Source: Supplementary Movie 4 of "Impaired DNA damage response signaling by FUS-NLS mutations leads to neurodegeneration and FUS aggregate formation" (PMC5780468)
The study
The authors grow spinal motor neurons from human induced pluripotent stem cells of healthy controls (Ctrl) and of ALS patients with mutations in the nuclear localization signal of FUS, and study DNA damage, FUS and axons in them.

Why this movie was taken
It tests drugs used to induce DNA damage, applied to one end of the culture only. Cell bodies sit on the proximal side of a microfluidic chamber; axons grow through 900 µm channels to the distal side. Live imaging at 21 days in vitro with the mitochondrial dye JC-1: red, intact membrane potential ("active"); green, compromised ("inactive"). Left column, distal end of the channels; right, proximal end. Rows from top: Ctrl mock, FUS mutant mock, Ctrl with etoposide to the proximal site, etoposide to the distal site, arsenite to the proximal site, arsenite to the distal site. Which cell line is in each row is not stated. Clock 0 to 119.4 s, about 0.6 s per frame. Scale bar 10 µm.

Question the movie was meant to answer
Do mitochondrial movement and membrane potential in each part of the axon depend on FUS genotype, on the drug, and on where the drug is applied?

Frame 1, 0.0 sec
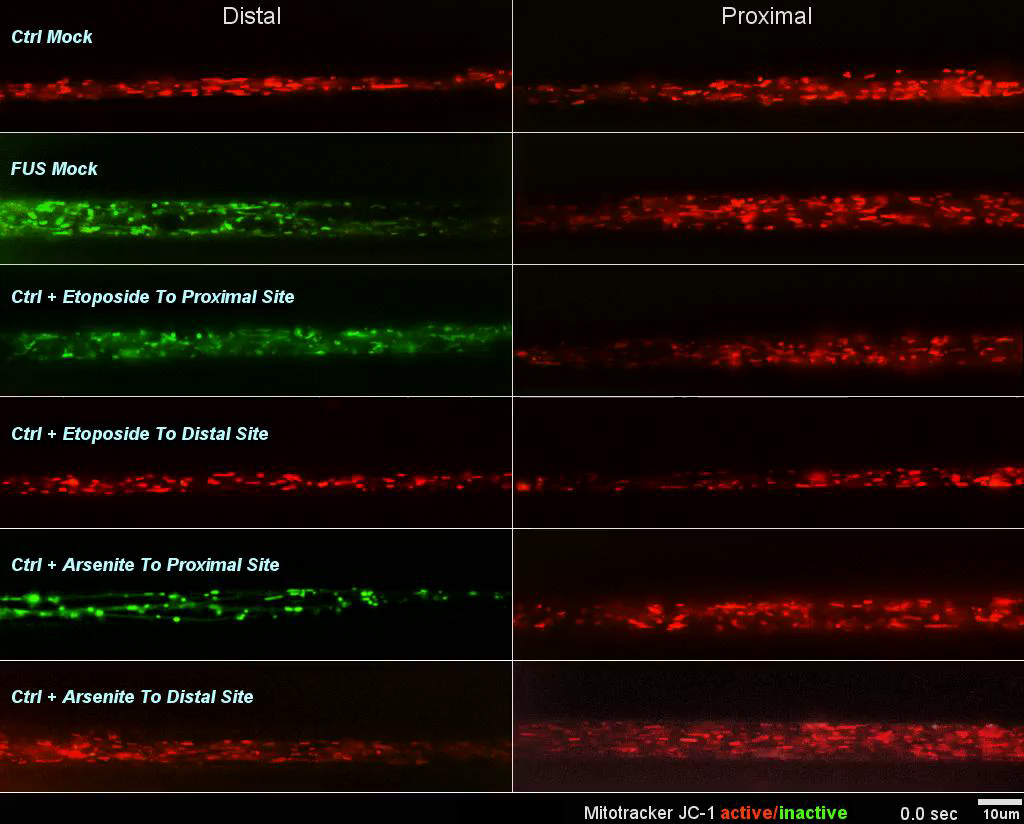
Each channel holds a bundle of motor axons whose mitochondria supply ATP far from the cell bodies. Normally, kinesin carries mitochondria outward along microtubules and dynein brings them back, while respiration keeps their inner membrane polarized. JC-1 reports that potential: it concentrates and aggregates in polarized mitochondria and stays monomeric where potential is low. Etoposide traps topoisomerase II on broken DNA, whereas arsenite causes oxidative stress more broadly, so applying each drug at one end tests whether axons fail from local toxicity or from injury at the soma.

Potential has already been lost in a compartment-specific way. Proximal mitochondria carry the JC-1 aggregate signal in all six rows, many of them as short rods. Distal mitochondria match them in untreated controls and after either drug is given distally, but show the monomer signal in untreated FUS mutant axons and in controls given either drug proximally. Direct distal exposure therefore does not reproduce the defect, which favours a soma-derived cause, probably nuclear DNA damage for etoposide; arsenite is less specific. After either proximal drug roughly half of the distal mitochondria look nearly round, against about a sixth to a third in the other distal segments, suggesting fragmentation or swelling. After proximal arsenite they also sit on few, thin axons, where some larger beads could be axonal swellings filled with monomer. One frame cannot show transport, so whether depolarized mitochondria still move remains open.

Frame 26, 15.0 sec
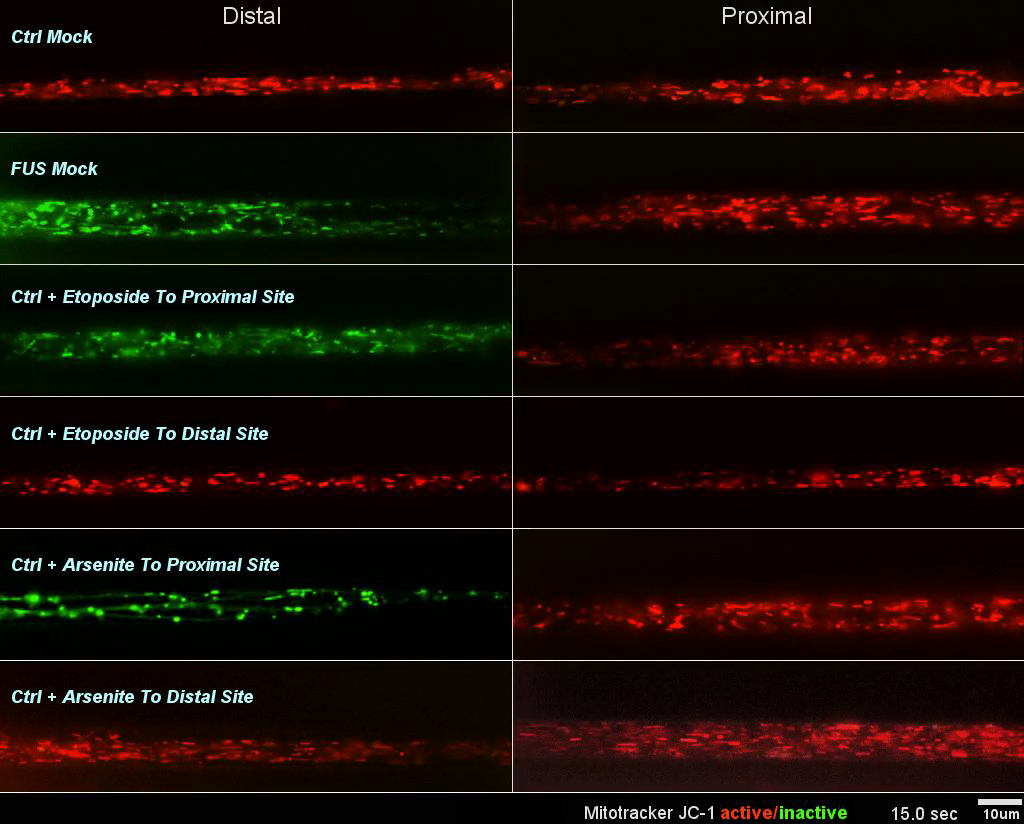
Motors are carrying a minority of mitochondria on long directed runs in the polarized axons, past neighbours that stay docked. After distal arsenite, proximal mitochondria run up to about 20 µm in these 15 s, at roughly 1.3 µm/s and mostly away from the soma, if the panels follow the channel as their distal-to-proximal layout implies; distal ones run mainly back toward it. FUS mutant axons are just as capable near the soma, where one mitochondrion travels outward by about 18 µm. Such speeds fit kinesin and dynein, not diffusion.

By contrast, no distal mitochondrion makes a comparable run in FUS mutant axons or after either drug is given proximally, and after proximal arsenite the bright distal beads keep their places. Low potential and loss of long-range transport therefore coincide. ATP shortage, loss of motor adaptors or damaged tracks could each explain it; this interval cannot rank them. No compartment switches its JC-1 state, so the potential defect is stable on this timescale.

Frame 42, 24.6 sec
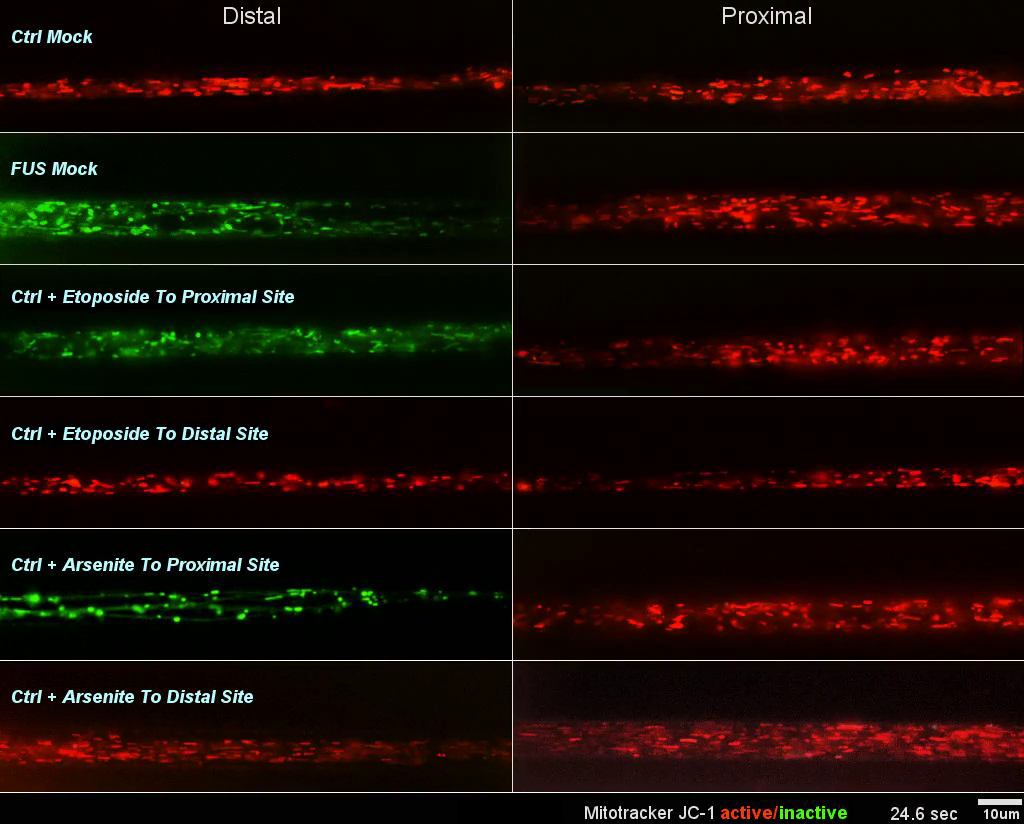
Polarized axons keep a mixed population, with mobile mitochondria passing docked ones. A distal mitochondrion in untreated controls runs about 16 µm toward the soma in these 10 s, and proximal mitochondria in FUS mutant axons run outward by up to about 10 µm. Controls given arsenite distally remain the busiest near the soma. After proximal etoposide, the proximal segment shows only faint movers; its aggregate signal rises by about a fifth throughout without the monomer falling, so illumination or display is as likely a cause as a real gain in potential. Polarization therefore permits movement but does not ensure it; in other neurons, too, many axonal mitochondria are stationary at any moment.

After proximal arsenite, the bright distal beads still hold their positions. At about 0.5 µm/s, a sustained run would cover roughly 5 µm here, so none is making one. Most distal FUS mutant mitochondria also stay in place, but one faint organelle creeps toward the soma at about 0.25 µm/s, so the block is not quite absolute.

The proximal segments lie nearest the proximally applied drugs yet stay polarized, so short-range toxicity explains the distal loss poorly. Failing supply from the soma, or greater distal vulnerability, remains possible.

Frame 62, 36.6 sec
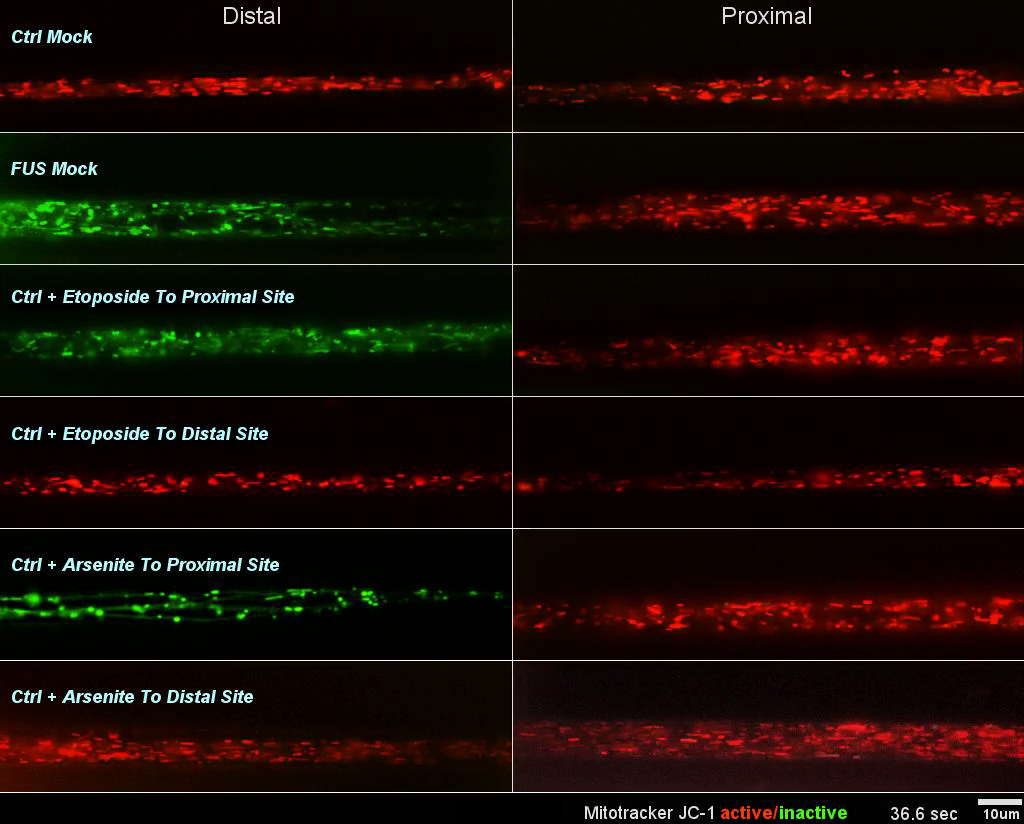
Distal mitochondria that keep their potential also keep being transported, even where the drug is applied directly to them. Within these 12 s, distal mitochondria run about 13 to 15 µm: outward in untreated controls, and toward the soma after distal etoposide or distal arsenite, while others stay docked. Local exposure has therefore not stopped the motors or visibly broken the microtubule tracks, which fits topoisomerase damage acting mainly where nuclear DNA lies.

After proximal arsenite, the bright distal beads have now stayed put for the whole 36 s. Even a drift of 0.1 µm/s would have added up to more than 3 µm, so they look arrested or tethered rather than merely slowed. Most depolarized mitochondria in FUS mutant axons also hold position, although near the soma of the same genotype several polarized ones run outward, by up to 18 µm.

At the proximal end of the arsenite-treated neurons, the main clusters stay in place despite intact potential, and the few movers cover 5 µm or less. Potential alone thus does not set motility; docking and motor attachment probably matter too. No compartment changes its JC-1 state.

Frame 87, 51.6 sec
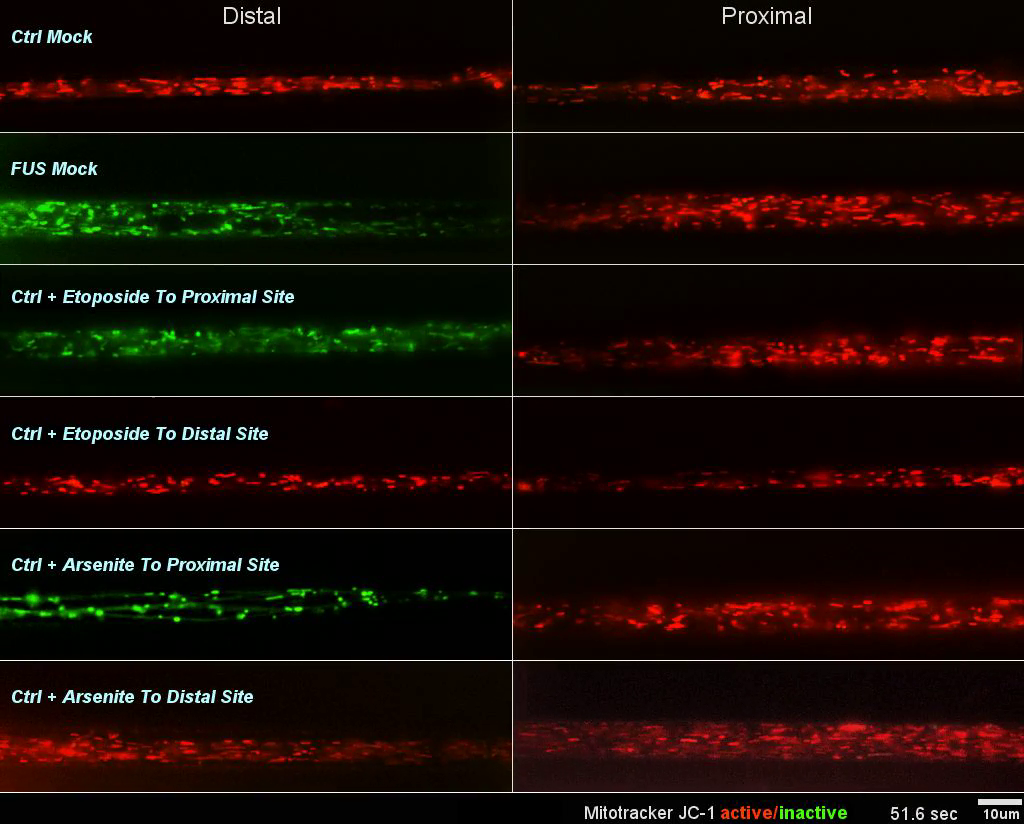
After proximal arsenite, the axons show working transport near the soma but arrest farther out. Over these 15 s one polarized proximal mitochondrion runs outward by about 12 µm at 0.8 µm/s, passing clusters that stay docked. Proximal etoposide leaves the same capacity: bright, elongated mitochondria enter the proximal segment from the soma side and run outward by up to 14 µm at about 1.1 µm/s. Distally, the rounded, depolarized beads after arsenite keep the same spacing, now for 51 s, and no distal mitochondrion runs after proximal etoposide.

This argues against a motor shutdown throughout the neuron. Kinesin or dynein must still engage tracks proximally, so the block probably lies in the distal axon: too little local ATP, failing tracks, or swollen mitochondria stuck in thin axons. Distal-first failure resembles the dying-back pattern described in ALS (PMC6819591), although the two panels need not show the same axons.

In untreated controls a distal mitochondrion runs outward by 20 µm, and runs continue at both ends after distal dosing. FUS mutant axons split in the same way as the proximally dosed controls, with outward runs of up to 21 µm near the soma and most distal mitochondria in place. No compartment changes its JC-1 state.

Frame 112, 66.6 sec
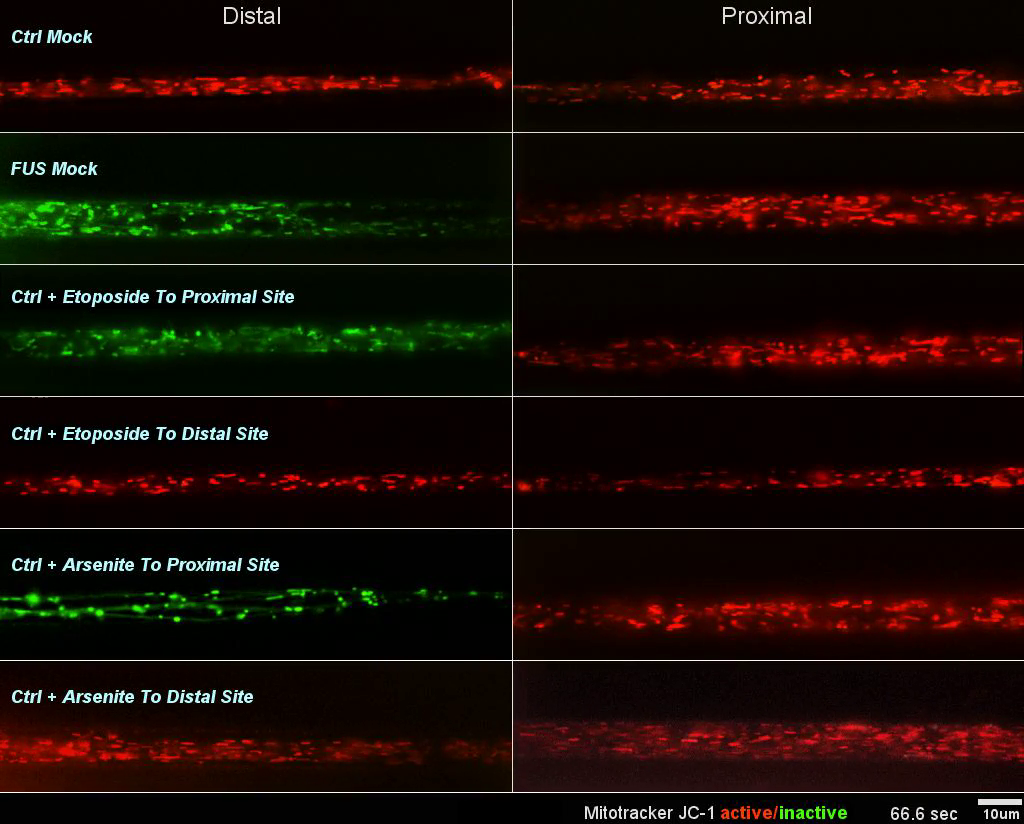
The polarized axon segments keep sending single mitochondria on fast runs through a docked majority. After distal etoposide, proximal mitochondria travel both ways, one outward by about 13 µm at 0.9 µm/s and several toward the soma, while their neighbours stay put. Proximal FUS mutant mitochondria run outward by up to 17 µm at about 1.4 µm/s; after proximal arsenite, runs near the soma are shorter, under 6 µm. Docking, perhaps through anchors such as syntaphilin, probably holds most of the rest.

The bright distal beads after proximal arsenite have now kept their spacing for 66 s, and most distal FUS mutant mitochondria also remain in place, apart from a faint one that moves toward the soma at about 0.35 µm/s. Shape varies among the depolarized populations: many FUS mutant mitochondria are still short rods, whereas near-round ones are commoner after either proximal drug. Low potential therefore does not by itself require rounding here, so the drugs may add swelling or fission. The sparse, thin axons are what set arsenite apart.

No compartment regains or loses potential, so the distal defect looks established before imaging rather than a brief fluctuation.

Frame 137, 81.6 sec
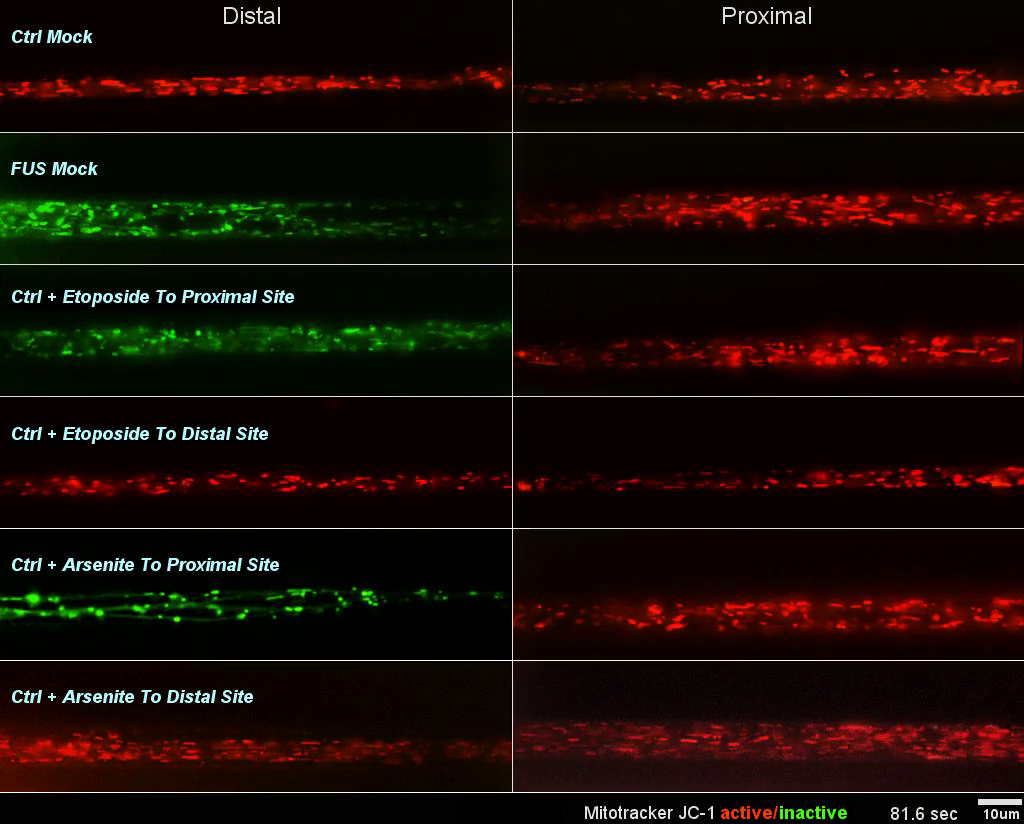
Distal arrest now looks shared by all three depolarized populations. After proximal etoposide, the brightest distal mitochondria and clusters keep their places over these 15 s, as most FUS mutant mitochondria do. The bright beads after proximal arsenite have held their spacing for 81 s, so even 0.05 µm/s of steady drift would have added up to about 4 µm. Crowding is unlikely to hide long runs, because movers much dimmer than the docked mitochondria would still stand out. The one clear exception is the faint organelle in FUS mutant axons, which is still travelling toward the soma at about 0.35 µm/s.

Polarized axons remain busy. A distal mitochondrion runs outward by about 20 µm after distal etoposide, and others run mostly toward the soma after distal arsenite. After proximal etoposide, several proximal mitochondria run outward by up to 12 µm while the distal ones stand still, so departures from the soma continue. Mitochondrial density stays similar, with no obvious pile-up or clearance. Mutant FUS and soma-side injury may thus converge on the same distal failure, but the shared outcome does not prove a shared pathway or show whether depolarization causes arrest.

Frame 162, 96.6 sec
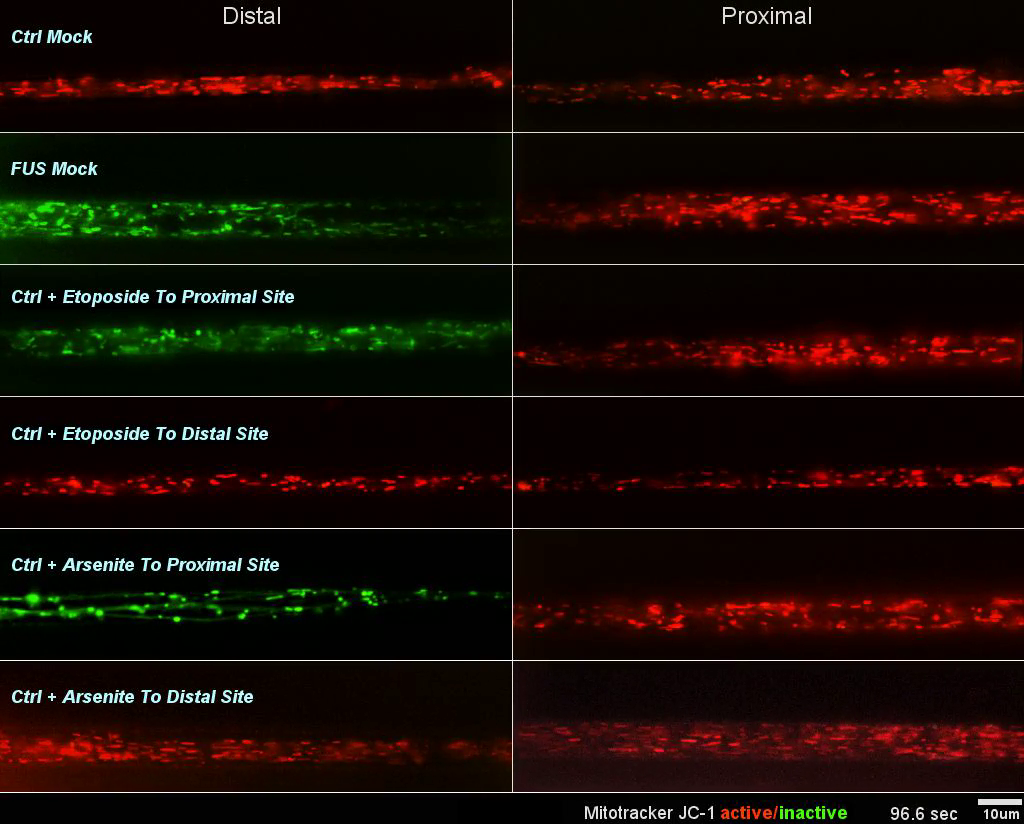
Distal axons after proximal arsenite remain structurally continuous although their bright mitochondria do not move. Thin processes still link the depolarized beads, whose spacing is unchanged at 96 s, and none of them visibly breaks or retracts. Gross axon fragmentation therefore does not explain the arrest, although microtubules could be damaged inside an intact membrane, or motors could lack ATP. Most distal mitochondria in FUS mutant axons and after proximal etoposide also hold position.

Near the soma of the same arsenite-treated neurons, single mitochondria run in both directions past persistent clusters, about 7 µm outward and up to 10 µm back toward the soma. Both kinesin and dynein are therefore probably working there. Polarized segments elsewhere carry longer runs: after distal arsenite, proximal mitochondria travel roughly 20 µm either way, and proximal FUS mutant mitochondria run 18 µm outward.

No segment changes its JC-1 state, and polarized proximal mitochondria show no spread of depolarization from the distal end. The failure looks like a steady distal state, with its cause still unresolved.

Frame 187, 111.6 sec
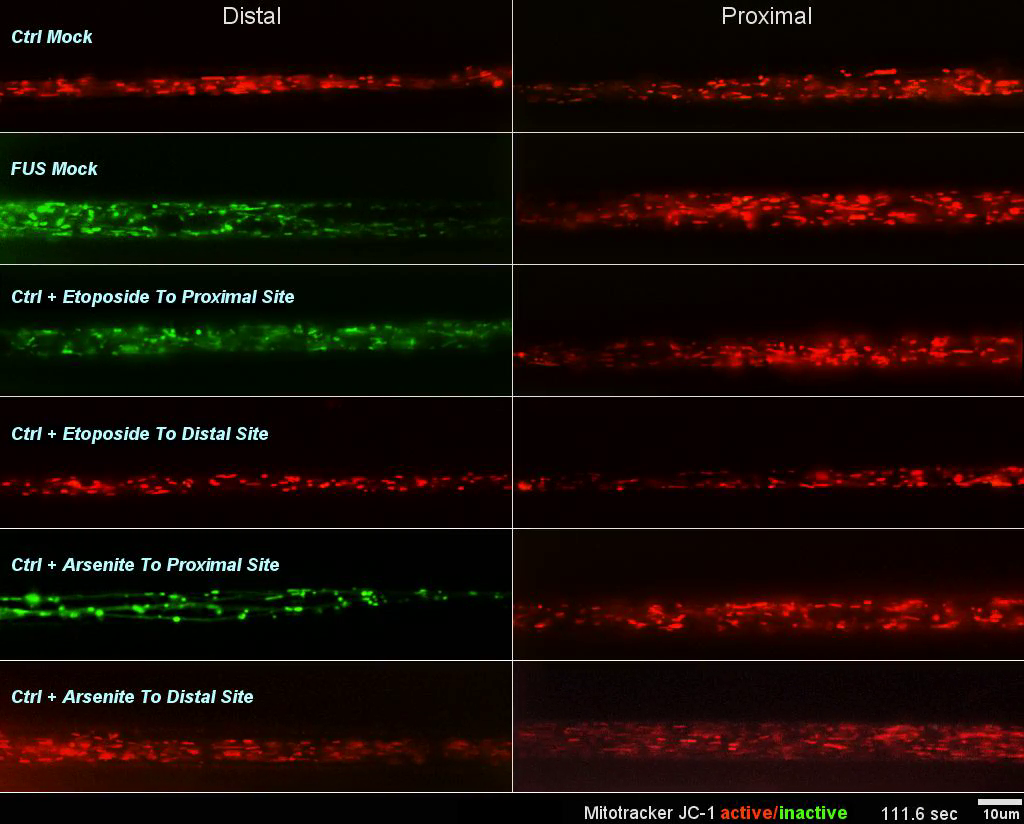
Control axons are exporting a long mitochondrion from the soma side. In untreated controls, one polarized rod about 5.5 µm long runs outward along the edge of the proximal bundle, covering roughly 15 µm in these 15 s at about 1 µm/s and passing smaller mitochondria that stay docked. Its steady one-way course points to kinesin. After proximal arsenite, proximal mitochondria still run about 8 µm in each direction, so transport there continues at a lower level.

The bright distal beads of those neurons have now held their spacing for 111 s. Even 0.03 µm/s of steady drift would exceed 3 µm, so slowing alone is an unlikely explanation. Most distal mitochondria in FUS mutant axons and after proximal etoposide also stay put.

Within this movie, potential and motility therefore follow genotype and dosing site more than the drug: mutant FUS resembles soma-side injury, while distal exposure spares polarization and movement at both ends. The distal runs after distal arsenite go mainly toward the soma here, so exposure may still shift their direction. Failed supply from damaged somata is a plausible link, but single bundles cannot prove it. JC-1 looks uniformly monomeric in each failed segment, although the display may hide a few polarized organelles.

